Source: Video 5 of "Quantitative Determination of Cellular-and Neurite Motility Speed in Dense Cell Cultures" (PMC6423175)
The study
The authors develop software to segment cells and cell parts in time-lapse images and measure how fast they move. They test it on simulated cells, rat hippocampal cultures, chicken glia and primary rat brain pericytes.

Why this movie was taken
The text does not cite this file, but the printed label and outline fit the plasma membrane analysis of single, stationary pericytes. Pericytes were imaged by phase contrast every 5 min, then background-corrected and excised digitally. The thin pale line appears to be the automatically segmented cell perimeter. The colours are processed and not explained; they may be an overlay of successive frames, not fluorescent markers. The inset graph, labelled Move_Dif T:10, appears to plot a frame-difference motility score (threshold 10) against frame number. "Exp. Ampl. Factor" is not explained. The clock reads hours:minutes:seconds, from 00:00:00 to 09:55:00. Treatment (control or oxygen-glucose deprivation) is not stated; no scale bar.

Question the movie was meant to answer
How do the outline, area and membrane of one pericyte behave over time, and how does the motility score relate to this?

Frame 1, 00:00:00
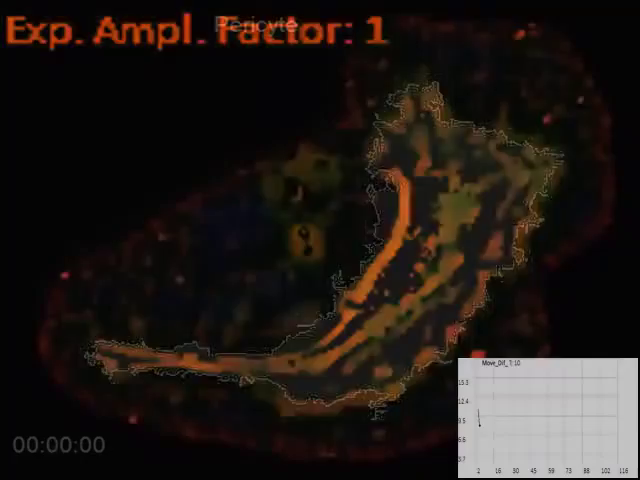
The cell is a single rat brain pericyte, a contractile mural cell that in the living brain wraps capillaries, helps set their diameter and supports the blood-brain barrier. On a flat dish it has no vessel to grip, so it spreads. In cultured cells of this kind, actin polymerisation pushes thin lamellae outward, while actomyosin bundles anchored at adhesions pull back. A cell whose body stays put can therefore still have a busy membrane, and the experiment tests this by tracing the perimeter every 5 minutes and scoring frame-to-frame change.

At the start the pericyte is well spread and strongly asymmetric: a broad, fan-like sheet at one end narrows through a curved body into a long, thin process. Thick ridges run along the body and converge into that process, probably thicker cytoplasm or bundled cytoskeleton under tension; the contrast is processed phase, so neither actin nor the nucleus can be identified. The smooth concave flank between fan and process would fit an edge under tension between adhesions. The perimeter is most ragged around the fan, suggesting ruffles or small protrusions, though segmentation of a thin, faint edge adds jaggedness. The motility score has only its first points, dropping from about 11 to 9, too few to show a trend.

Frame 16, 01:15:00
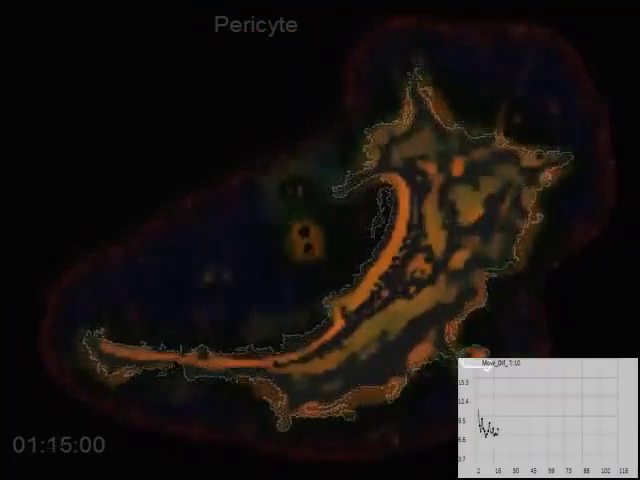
The pericyte is reshaping its margin while its body and long process stay in place. Around the fan, the ragged edge gradually resolves into pointed corners joined by inward-curving arcs. The blunt far lobe has become a sharp spike by about 50 minutes, a thin spur extends from the inner corner, and the lower margin draws to a point late in the interval. This pattern fits adhesions holding the corners while actomyosin and membrane tension pull in the edge between them; retraction, not just protrusion, could therefore sharpen the spikes. The concave flank persists, supporting the earlier tension reading, although its traced line is partly doubled by segmentation.

Inside the fan, material regroups into a ridge beside the strong inner one, probably through cytoskeletal or cytoplasmic rearrangement.

The motility score falls early, then fluctuates around 7 to 9. Slow remodelling can thus change the outline substantially without raising a frame-to-frame score.

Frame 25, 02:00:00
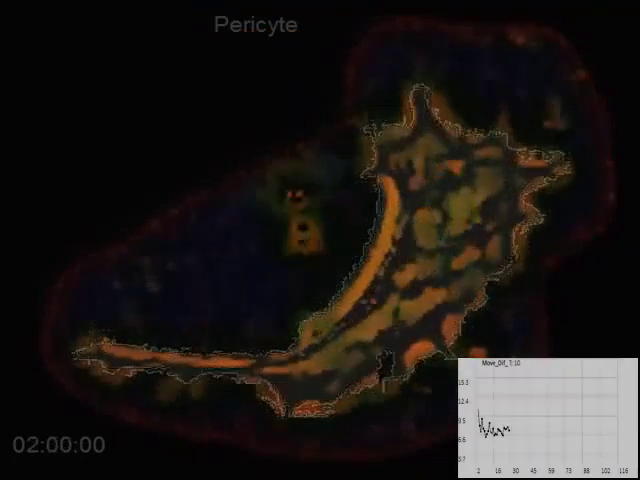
The pericyte is taking back some of its pointed extensions while filling in its concave side. The thin spur at the inner corner shortens and is gone by about 01:40, probably after its tip detached. The thick inner ridge, which had hooked toward that spur, unbends into a gentler arc. The lower flank meanwhile advances into the hollow where body meets process. Losing an anchor would redistribute tension along this edge, but local lamellar protrusion could contribute, and phase contrast cannot separate the two.

The fan's uppermost spike shortens to a blunt finger, and the lower corner also pulls back and flattens. The long process stays in place, and its tip tapers and reaches slightly farther out. Remodelling is therefore local, with gains and losses at different sites.

The ridge that had formed beside the inner one breaks into patches, so it was transient. The motility score stays around 7 to 8.5, with smaller swings, consistent with slow, steady reshaping.

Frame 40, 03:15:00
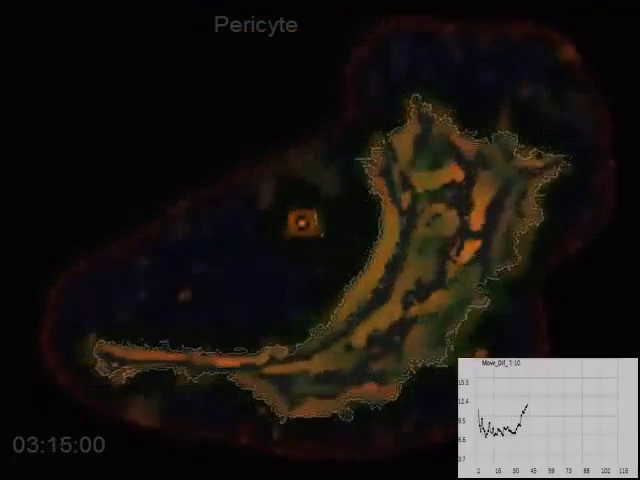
The pericyte shifts from slow edge remodelling to a broader reorganisation of its interior, while its long process begins to shorten. The process tip, which had been creeping outward, reverses and withdraws gradually, mostly after 02:25. The uppermost spike also shortens and its base broadens. In contrast, the flank between process and fan fills in and loses its deep notches, so the cell gathers its extremities without collapsing; the enclosed area stays level within a few percent.

From about 02:40, scattered patches in the fan consolidate into elongated bands around a central oval, possibly the nuclear region. By 03:15 the inner ridge is wider and less sharply defined, although its edge stays concave. Cytoplasm redistributing as actomyosin tension changes would fit, but a focus shift could also alter this contrast.

The motility score climbs from about 7 to nearly 12. The images themselves change only a little faster, and only from about 03:10, so the plotted trace seems to run some 10–15 minutes ahead of the pictures and should not be read against the frame beside it.

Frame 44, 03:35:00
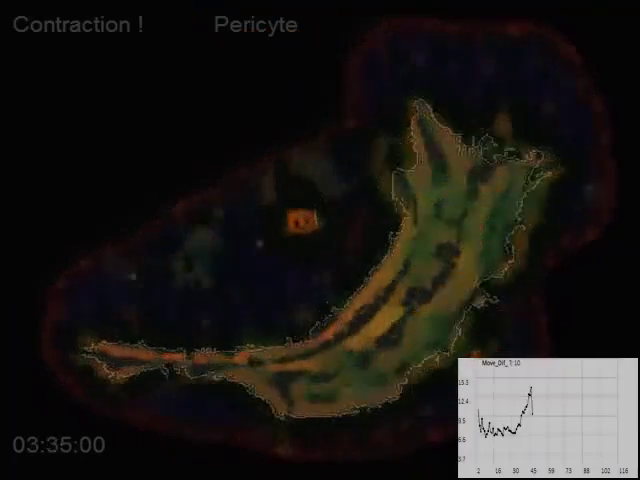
The pericyte enters a contraction, which the authors' on-screen label marks from 03:25. The enclosed area holds until about 03:30 and has fallen by roughly an eighth by 03:35. The fan narrows across its width while its uppermost spike stays in place and sharpens, as expected if an adhesion holds the tip while the sheet beside it is drawn in. The inner concave edge and its upper corner move toward the cell axis, mostly after 03:20. The outer margin also draws in, though cell-like texture left outside the traced line means segmentation exaggerates this.

Inside the fan, the cross-band and central oval fade, leaving streaks running lengthwise toward the process. Myosin II pulling on actin bundles probably explains this. Calcium entry drives contraction in brain capillary pericytes (PMC9057602), but nothing here reports calcium or Rho-kinase, and the trigger is unknown.

The process keeps its width, and its tip reaches slightly outward again, so its earlier shortening was not lasting withdrawal. The motility score peaks near 14.5 at 03:30, then drops to about 10 although the images are still changing faster from frame to frame, as expected if the trace runs ahead of the pictures.

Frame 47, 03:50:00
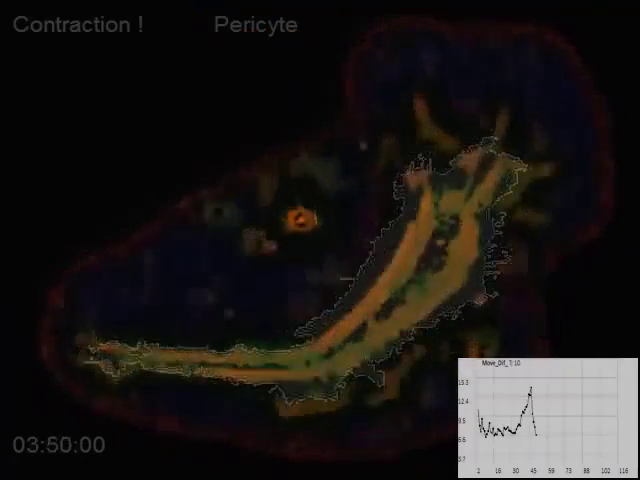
The pericyte completes most of its contraction, losing about a third of its area between 03:30 and 03:50 by narrowing while keeping most of its length, as expected if adhesions hold both ends as actomyosin draws in the sheet between them. The lower margin and uppermost spike drop out of the outline first, by 03:40. Two lengthwise ridges then sharpen in the fan, and by 03:50 they continue through the bend into the long process, whose tip barely moves. Narrowing thus spreads from fan toward process, probably gathering cytoplasm into a thicker cord.

The dark strips flanking the ridges could be thin remaining lamella or a phase halo around the thickened cell, so the line widening on the concave side need not mean protrusion.

Shapes of the former spike and lower margin persist outside the outline: adherent residue, or ghosts from background correction. My earlier readings of a held spike and segmentation-exaggerated retraction are therefore less secure.

The displayed motility score falls to about 7, yet the pericyte changes most between frames at about 03:45, roughly 15 minutes after the score's peak. The low value beside this frame therefore reflects a misaligned trace, not a contraction too small to register.

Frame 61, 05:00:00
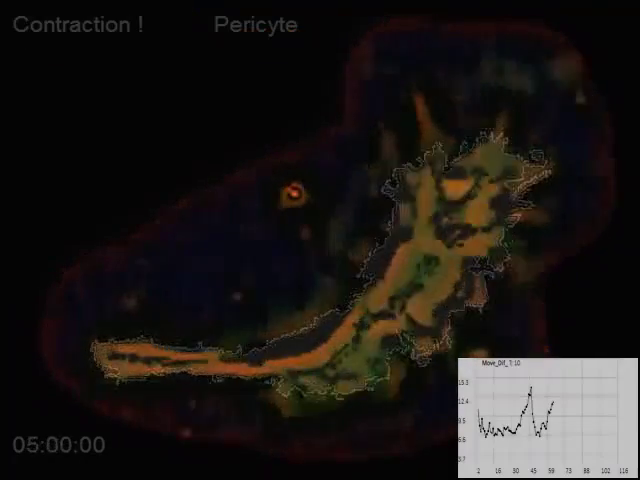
The pericyte first holds its contracted form, then begins to loosen and rework it. Until about 04:25 the two lengthwise ridges bow apart and meet at either end, outlining a spindle in the body. By 04:35 its centre fills into a smooth swelling, probably thickened cytoplasm gathered around the nucleus, although phase contrast changes with thickness and cannot confirm this.

From about 04:50 the swelling breaks into patches and short ridges, and the fan end broadens modestly with many small points. The enclosed area is still about a quarter below its resting level, so this is loosening more than regrowth. It fits falling actomyosin tension and the first renewed actin-driven protrusion, despite the persisting "Contraction" label. The lower flank near the bend also becomes lobed and patchy, while the process pulls in slightly early on and blunts, but stays extended.

Frame-to-frame change in the cell is lowest at about 04:05–04:10, when it is narrow and still, and is climbing again by 05:00. The motility score shows the same dip and rise, reaching about 12, but earlier. It seems to follow how fast the cell reorganises, including internally, rather than how large it is.

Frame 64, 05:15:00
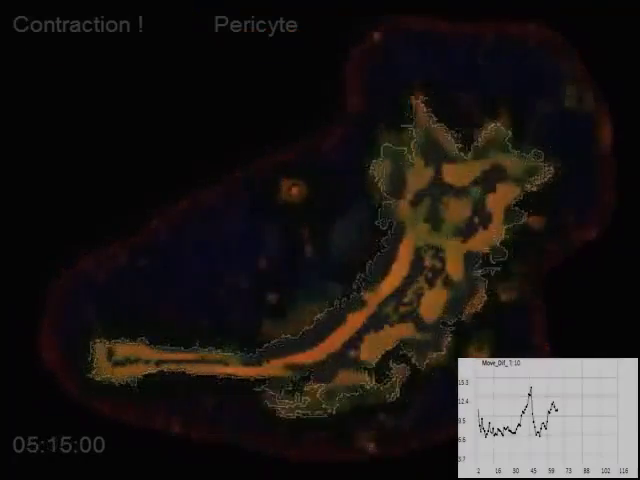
The pericyte respreads abruptly, regaining about 30% in area between 05:05 and 05:15, flattening its body while its fan end pushes back into ground it had given up. The fan edge bulges toward the former uppermost spike by 05:10, and by 05:15 the outline runs up to its tip. Retraction fibres guide respreading along old adhesive tracks after cell division (PMC7614879), and something similar probably applies here. It favours my earlier residue reading over a ghost, although segmentation could simply have recaptured persistent contrast, and would then overstate the jump. The lower flank also spreads outward near the bend, while the long process stays anchored.

Inside, the swollen body opens up from its centre. A continuous, narrow ridge remains along the concave side, with separate patches opposite, and the fan becomes a mesh of patches. Thick cytoplasm draining into the spreading margin would fit, with the ridge perhaps a cable still under tension.

The motility score tops out near 12 and eases to about 11. The cell's interior, however, changes fastest at about 05:10, so respreading is at its height here and the easing belongs to a trace that runs ahead.

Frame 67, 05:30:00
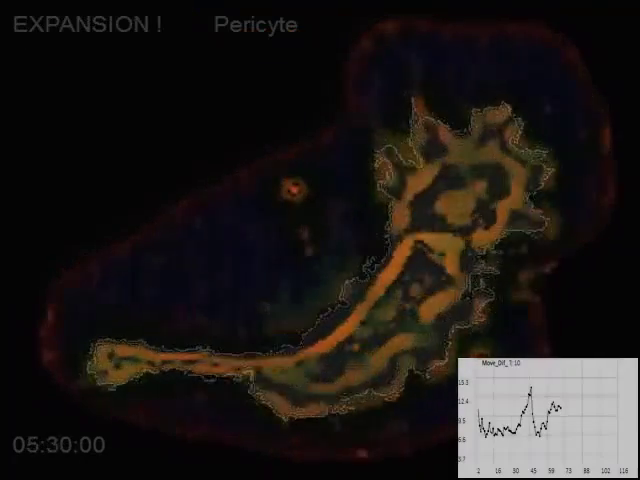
The pericyte keeps spreading along several margins, but its fastest regain of area is past: the outline adds only a few percent in these 15 minutes. The on-screen label changes to "EXPANSION" only at 05:25, after the main widening. The lower flank advances most coherently: its separate lobes merge and the deep notch between them fills by 05:25, leaving a broad, continuous lamella beside the bend. The fan extends its blunt lobe next to the former spike and adds a point on its outer side, probably by actin polymerisation outpacing a relaxing actomyosin pull. The long process barely moves, so both ends probably remain anchored.

Inside the fan, the mesh resolves into a near-ring around a central patch, while a crossbar sharpens at the neck. A central oval was also present before contraction, which makes a nuclear region flattening back into view more plausible, though still unproven. The ridge along the concave side persists, so relaxation is probably uneven.

The motility score holds near 11, while frame-to-frame change in the cell eases slightly, so reorganisation is slowing a little from its height at about 05:10.

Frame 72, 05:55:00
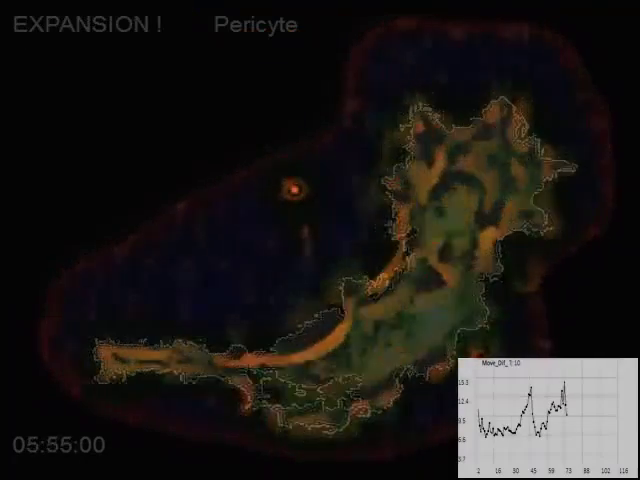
The pericyte remodels its interior as it expands, probably flattening its thick, tense body into a more even sheet, and its area returns to the level it had before contraction. Ridges and patches along the lower body soften from 05:40, then become nearly uniform by 05:55. The neck crossbar thickens into a wedge and merges with the fan's central patch by 05:50, while the surrounding ring breaks into arcs. That merging weakens my reading of the central oval as a separate nuclear region.

The concave-side ridge holds until 05:50; by 05:55 its upper part is thin and broken while its lower part still runs into the process. Local disassembly or release of a tensed actomyosin cable would fit. A stationary particle nearby also brightens, however, so a focus shift may exaggerate the contrast changes, and the lower outline splits through segmentation.

Margins change unevenly: the fan loses its inner lobe but gains an outer point. The motility score shoots to its highest value, about 15, by 05:45, then falls to about 11. The images show no matching surge in this interval, which again points to a trace that runs ahead of them.

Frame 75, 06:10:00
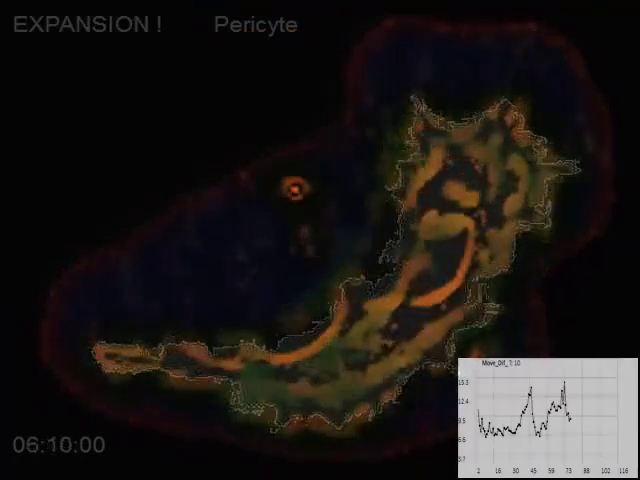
The pericyte abruptly rebuilds contrast inside its body while its margin spreads more slowly, so the even sheet at 05:55 was short-lived and should not be taken as lasting flattening. By 06:00 the lower body again shows ridges, and the neck wedge has separated into a broad crossbar with a distinct patch above. This is the largest frame-to-frame change so far, yet the nearby particle and the bare substrate do not change with it, so a focus jump is unlikely to explain it alone. A curved ridge then lengthens until, by 06:10, it meets the crossbar and borders a smooth oval zone. This could be a nuclear region edged by thick cytoplasm, or a space framed by tensed actin bundles; phase contrast cannot decide.

The upper concave-side ridge does not return, and the faint edge there moves outward by 06:10, as expected if local tension has fallen. The lower flank keeps a continuous, scalloped margin, probably lamella held by scattered adhesions, while the process stays extended.

The displayed motility score settles near 9.5–10. Allowing for its lead of about 15 minutes, its highest peak, plotted at 05:45, probably belongs to the internal change at 06:00, so the score does register internal rearrangement.

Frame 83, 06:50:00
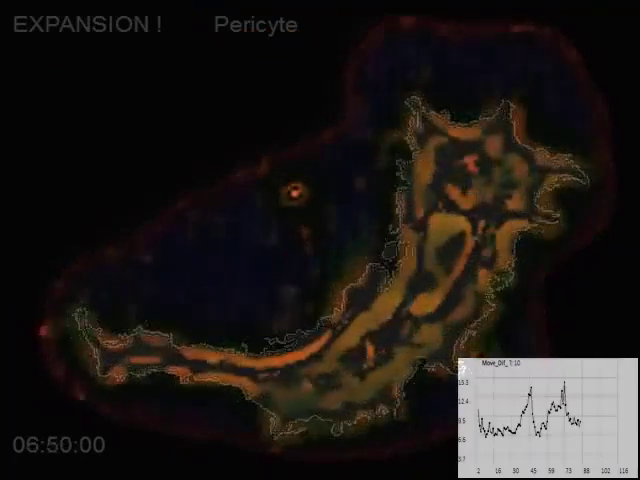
The pericyte moves from broad spreading to shaping and anchoring its new outline. On the fan, irregular lobes resolve from 06:25 into pointed corners joined by inward-curving edges, and by 06:45 the outer point divides into two claw-like prongs. As before contraction, this fits adhesions holding the corners while renewed actomyosin tension pulls in the membrane between them. The long process also changes: it broadens along its shaft, splays at its tip and sends out a spike, reaching farther from the body, so growth there continues, probably by actin polymerisation.

On the concave side, the notch below the fan fills by about 06:30, and by 06:45 a long band again runs from the neck toward the process. The upper ridge thus partly re-forms, contrary to my last note's implication of lasting loss of tension. The oval zone stays in place while its interior partly fills from the crossbar side; this persistence modestly favours a nuclear region.

The motility score stays near 9–9.5 and the images change slowly, consistent with gradual consolidation.

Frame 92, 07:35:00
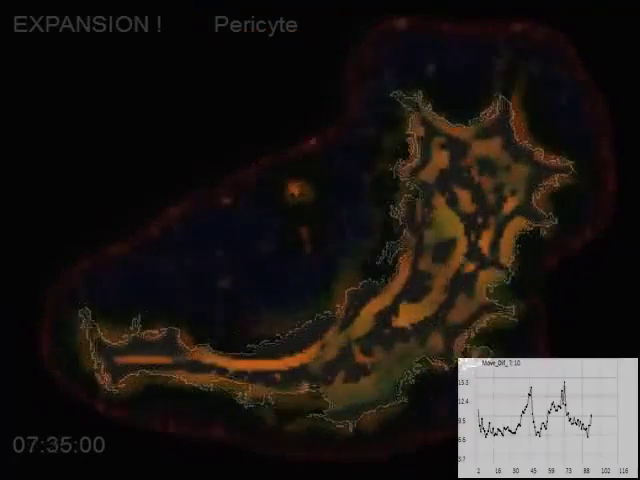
The pericyte holds its expanded shape and area overall but keeps exchanging material locally. On the outer flank of the body, between fan and lower flank, the edge draws into a notch and a pointed spur stands out below it, clear by 07:20–07:30. This resembles the earlier anchored corners: probably an adhesion holds the tip while tension pulls in the membrane beside it. The fan's outer prongs become shorter and blunter.

Inside, the fan's crossbar breaks into patches from about 07:20, and the oval zone narrows as its upper fill shrinks to a wedge. This change of shape weakens my reading of a nuclear region. The process, in contrast, is building up: its shaft is now about one and a half times as wide as before the first contraction, and a single central ridge, clear from about 07:00, runs between thin margins. Lamella spreading on both sides of a cytoskeletal bundle or thickened core would fit.

The lower flank's process-side corner leaves the outline between 07:30 and 07:35. Faint texture remains there, so thin lamella missed by segmentation is as plausible as detachment. The motility score sinks to about 7, then jumps to about 10 while the pericyte itself is at its quietest, so the jump cannot belong to this moment.

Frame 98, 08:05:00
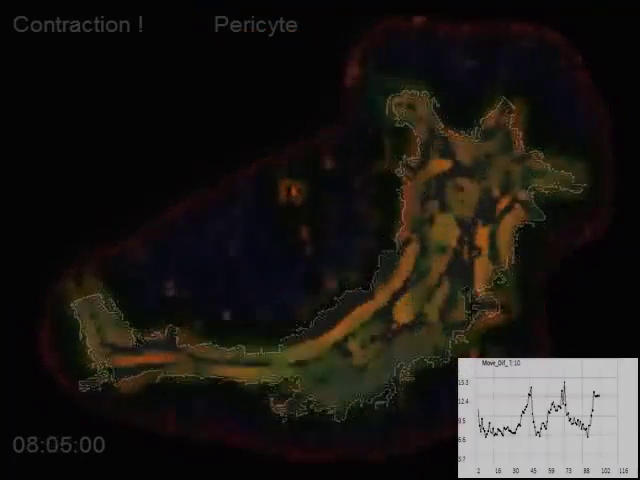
The pericyte begins a second contraction, labelled from 07:50, but so far it reorganises its interior more than it shrinks. The oval zone fills in and is lost by 08:05, making it a poor marker of the nucleus. Fan patches align into lengthwise ridges, and the concave-side ridge becomes a cleaner band, much as before the first narrowing. Actomyosin gathering along the cell axis would fit.

The strong ridge through the bend instead fades after 07:50 and splits into two thin strands by 08:05, probably as cytoplasm or cables redistribute under the new load; a focus change could contribute.

The extremities extend rather than retract: the outer prong lengthens into a blade, the inner fan corner swells into a knob, and the process tip flares. Cytoplasm squeezed outward or local protrusion could explain this. The outer spur shortens, but the lower flank stays broad and ragged; its process-side corner is back in the outline by 07:45, so its loss was probably a segmentation failure.

The plotted motility score is already above 13 by 07:45, but the interior starts changing fast only at 07:55, while the enclosed area still shows no clear fall at 08:05. Internal reorganisation therefore does precede shrinkage, by the images' own account.

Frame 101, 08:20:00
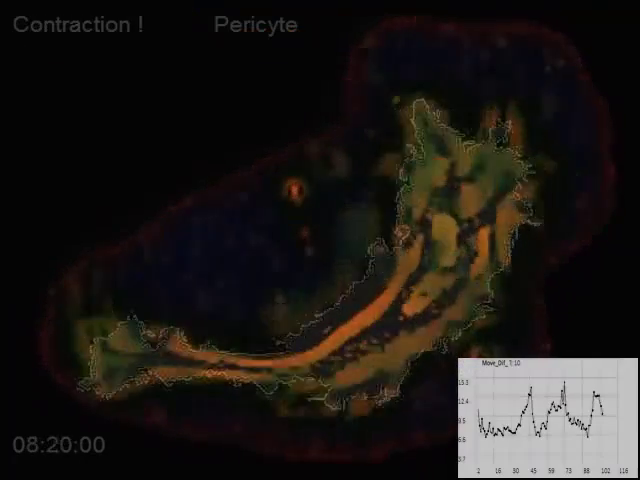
The pericyte's second contraction now reaches its outline, as the extensions that grew out earlier are drawn back and about an eighth of its area is lost by 08:20. The fan's outer prong goes first, by 08:10. The process's upward flare shortens over 08:10–08:15, and the inner fan knob narrows to a point by 08:20. The flare leaves a pair of thin parallel streaks that fade within about 10 minutes, which suits retraction fibres letting go better than fixed residue. Streaks beyond the prong could be the same, although thin lamella missed by segmentation is possible.

The lower flank draws inward more gradually, and its patches merge into a lengthwise band beside the concave-side ridge. That ridge becomes continuous through the bend and into the process by 08:20, so the fading I described at 08:05 was transient. Two parallel bands also accompanied the first narrowing, which supports actomyosin and cytoplasm gathering along the long axis between anchored ends.

Within the fan, the upper ridge breaks up by 08:20, while an oval patch at the neck persists. The plotted motility score falls from about 13 to 10, but the pericyte still changes as fast from frame to frame as at any time in this contraction; the trace has simply moved on ahead.

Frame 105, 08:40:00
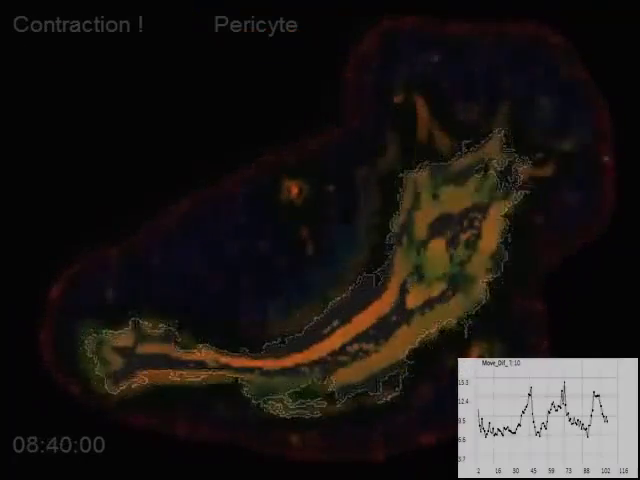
The pericyte's second contraction continues by pulling back the inner half of the fan. The inner spike thins from 08:20 and drops out of the outline between 08:30 and 08:35, leaving a straight, slanted fan edge up to the outer corner, which holds. Two thin strands stand out more clearly beyond the new edge as the sheet withdraws, which fits retraction fibres still tethered to adhesions, though undetected lamella remains possible.

The outer flank smooths and draws in slightly, and its patches join into a nearly continuous band opposite the concave-side ridge. These paired bands, now also clearer in the process, resemble the first contraction's spindle and probably mark axial actomyosin or thickened cytoplasm. The neck patch shrinks as a gap opens above it, so it is no secure nuclear marker either.

Retraction is uneven: the lower flank near the bend bulges by 08:30, through local spreading or recapture of faint lamella by segmentation. By 08:40 the area is roughly a fifth below its expanded level, against about a third in the first contraction, and it took about twice as long to get there. The motility score eases to about 9. The narrowing is therefore slower and less complete, partly because the process stays broad.

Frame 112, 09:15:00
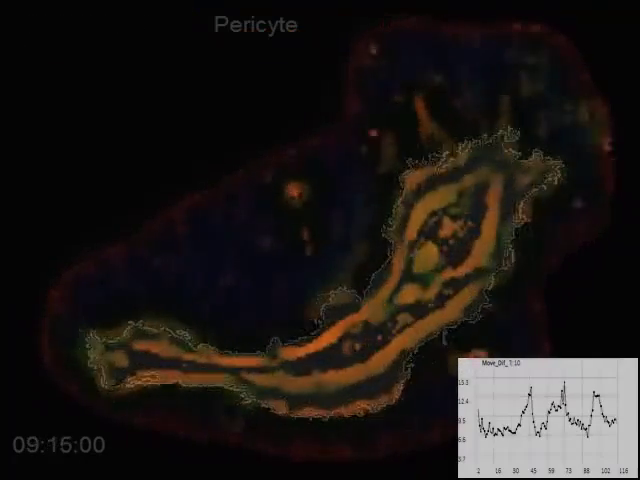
The pericyte ends its labelled second contraction by consolidating a tensed interior while its margin begins to spread again. The outer-flank band lengthens through the bend by 09:00 and runs alongside the concave-side band into the process, whose shaft is now about twice as wide as before the first contraction. In the fan, patches join into curved ridges that by 09:10–09:15 nearly enclose a spindle-shaped space, much like the one after the first contraction. Thick cytoplasm or actomyosin cables around a central swelling would fit both times. The neck patch, which I said was shrinking, instead rounds into a persistent oval with granules beside it; the nucleus is possible but unproven.

From about 08:50 the fan's outer corner extends back along its former prong, and by 09:00 the lower flank has a smooth, convex rim outside the band, probably lamella. The concave edge draws close to its band, except for a rounded bulge by 09:10, perhaps a local protrusion or faint lamella caught by segmentation.

The area recovers by about a tenth over 35 minutes, far more slowly than the 10-minute jump at 05:05–05:15. The motility score stays near 9–9.5, as expected of such gradual respreading.

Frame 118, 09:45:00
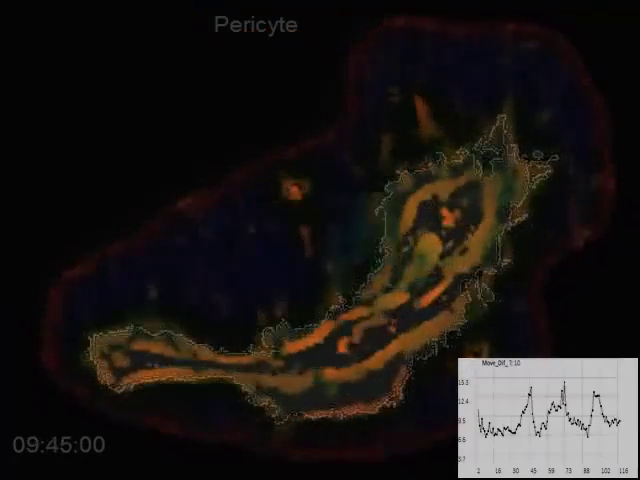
The pericyte continues to relax from its second contraction, spreading thin margins while its tensed interior loosens unevenly. Its area gains only a few percent and has levelled off by about 09:30, still roughly a tenth below the expanded state. Along the inner side of the fan, the edge moves outward from its band, mostly after 09:35. The band itself thins at the neck and is broken there by 09:45, as expected if an actomyosin cable disassembles or thick cytoplasm drains into the lamella. The fan also extends a point along a faint streak left by earlier retraction, again favouring regrowth along adhesive tracks, although segmentation could be recapturing faint membrane.

The lower flank's rim, smooth at 09:15, gains a pointed corner toward the process by 09:30, probably where a new adhesion holds the sheet. The concave-side bulge shrinks over the same interval, so it was transient.

The neck oval lengthens but persists, while nearby granules gather into a compact spot; a nucleus remains unproven. The process stays anchored and broad. The motility trace reads about 9 until it stops near 09:30; frame-to-frame change in the cell stays low afterwards, consistent with slower respreading than after the first contraction.

